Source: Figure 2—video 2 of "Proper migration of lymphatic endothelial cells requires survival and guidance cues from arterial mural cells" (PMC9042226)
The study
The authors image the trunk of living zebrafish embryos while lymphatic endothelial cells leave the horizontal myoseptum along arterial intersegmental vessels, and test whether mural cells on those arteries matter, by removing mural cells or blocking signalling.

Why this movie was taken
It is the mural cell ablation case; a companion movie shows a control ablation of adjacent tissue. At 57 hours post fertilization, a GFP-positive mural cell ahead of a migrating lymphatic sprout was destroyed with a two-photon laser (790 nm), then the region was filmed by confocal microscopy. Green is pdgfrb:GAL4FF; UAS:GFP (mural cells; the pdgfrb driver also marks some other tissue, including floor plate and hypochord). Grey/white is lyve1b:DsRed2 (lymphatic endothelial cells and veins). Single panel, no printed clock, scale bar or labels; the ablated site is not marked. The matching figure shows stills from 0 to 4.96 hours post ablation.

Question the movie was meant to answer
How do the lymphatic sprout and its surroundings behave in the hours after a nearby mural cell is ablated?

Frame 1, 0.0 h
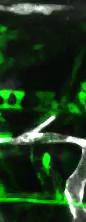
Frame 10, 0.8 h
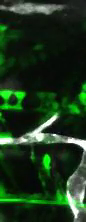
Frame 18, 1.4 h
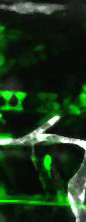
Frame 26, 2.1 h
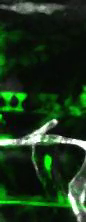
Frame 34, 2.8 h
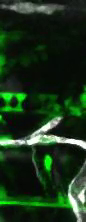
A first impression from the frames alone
The sprout stalls well short of the presumed lost mural cell. Seen: the pdgfrb-positive strand lost between about 0.1 and 0.3 h lies mostly dorsal to the floor plate, while the LEC tip never gets past the level just ventral to it. A gap of very roughly one sprout length separates them from the start. Inference: if that strand was the ablated cell, the sprout is not stopping at bare artery where it lost a touching partner. Either the mural cell acts at a distance (a diffusible cue or a change in the artery), it had thin processes too faint to see, or the stall has another cause. The notes treat the strand's loss and the stall as compatible but do not draw out what the gap implies for contact versus long-range support.

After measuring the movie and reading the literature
Lymph sprout stalls short of the destroyed cell
In one zebrafish embryo, the artery-wrapping cell that disappears after the laser shot lay about 25 micrometres ahead of a lymphatic sprout that then barely advanced, so the two were not visibly touching, but a single case cannot show that the lost cell acted at a distance.

Lymphatic endothelial cells leave the horizontal myoseptum and climb arteries that carry mural cells. This movie follows one sprout after two-photon ablation of a mural cell ahead of it. The test that would decide what the gap means, stall against distance across many ablations, cannot be run: there is one ablated sprout and no earlier image of it.

The observation holds for that sprout (1 of 1). A faint pdgfrb-positive strand is intact at the first two time points and falls to background between about 10 and 20 min, while neighbouring structures barely change. Significant loss reaches to about 24 um from the lymphatic tip, against a visible sprout of 19 um or more. The tip advances about 4 um in 5 h and puts out a faint process at the end. A weak tail of lost signal towards the tip cannot be told from noise.

The strand lies along the arterial wall in the transmitted-light version of the same embryo, and disappears at the same time. Figure 2 supplement 2 places one ablation arrowhead near it and another about 12 um from the tip. The second mark weakens the idea of a single distant target. Other pdgfrb-positive cells in the gap persist in the main movie, although a near-tip region fades in the companion, whose overlay confounds intensity.

Seen: no visible contact between tip and lost strand. Untested: why the sprout stalled. In two of two uninjured movies opened, a sprout went 5 h or more without clear dorsal advance. Neither is a close match: one waited at the myoseptum, and the other, chosen for lacking mural cell contact, kept moving sideways and had climbed before. They show that waiting is common, not that this stall was ordinary. The control began further dorsally, already on mural cells. I cannot say whether the sprout had stopped before the strand vanished, because 10 min is too short to tell. The published group difference, 3 controls and 4 to 5 ablated, favours a real effect of ablation.

The paper says targets lay ahead of the sprout, marks the sites and proposes secreted Cxcl12 and Vegfc. Other local Vegfc sources are known. So the gap is displayed and distance support already implied; only its measurement in one sprout is added. The finding is a modest caution about contact, not evidence for a new mechanism. The captions of Figure 2 videos 3 and 4 also appear swapped.

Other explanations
1. Ordinary waiting or earlier stage (40%). For: 2 of 2 unablated Fig 1 movies opened have 5 h or more without clear dorsal advance, by eye on sampled frames: video 4 for about 7 h at the myoseptum and video 6 near the floor plate from about 6.7 to 13.3 h. The control started further dorsal. Against: 0 of 2 shows a motionless tip at this level for 5 h. Video 6's tip moved sideways meanwhile, and it climbed during its first 6 h. Video 6 was chosen for lacking mural cell interaction, so its slowness may itself reflect a missing cue. Video 4 waited at the myoseptum and spent only about 2-3 h at the floor plate level. The paper's group difference (3 controls, 4-5 ablated) also speaks against it.

2. Cue acting at a distance (35%). For: the paper finds Cxcl12, Vegfc and Ccbe1 in mural cells and an intact LEC bridges a gap towards mural cells (1 of 1). Against: LECs contacting mural cells are the faster ones in the paper; video 6 climbs without contact; pdgfrb-positive cells persist near the tip; other Vegfc sources exist.

3. Fine process, or a second ablated cell nearer the tip (20%). For: lower arrowhead about 12 um from the tip, faint tail, near-tip fade in video 4. Against: no significant loss there in the main movie, where the cells persist.

4. Laser damage to artery or tissue (5%). The authors report intact flow; not measured by me.

5. Strand loss is a focus or display artefact: under 5%; local, one-step, in both renderings.

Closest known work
Nearest opened: PMC9042226, the source paper. Same embryo; it marks ablation sites ahead of the tip and proposes secreted cues. What is left as new is only the measured gap (about 24 um, 1 sprout) and the caution it carries. PMC7264274 (opened by passages): pdgfra-positive fibroblasts and neuronal structures locally supply Vegfc and its processing factors; it concerns earlier sprouting to the myoseptum and has no mural cell ablation in the passages read. Cha et al. 2012 and Bussmann et al. 2010 are known here only as cited by the source; searches did not return them. PMC9205398 (search result only): optical ablation of single brain pericytes in mouse; no lymphatics.

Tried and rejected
Focus shift, drift or bleaching as cause of strand loss. A lost process reaching the tip: suggestive tail, not significant. Loss of pdgfrb-positive cells by the tip: not in the main movie; the video 4 fade points the other way but its overlay and my grey subtraction confound it. Whether the sprout had already stopped before the strand vanished: withdrawn, because two time points span 10 min and control-speed advance would be only about 1 px. First tip tracker failed, replaced by an axis profile. A ventral sprout grows from about 0.8-1.3 h and appears in the published stills; not pursued.

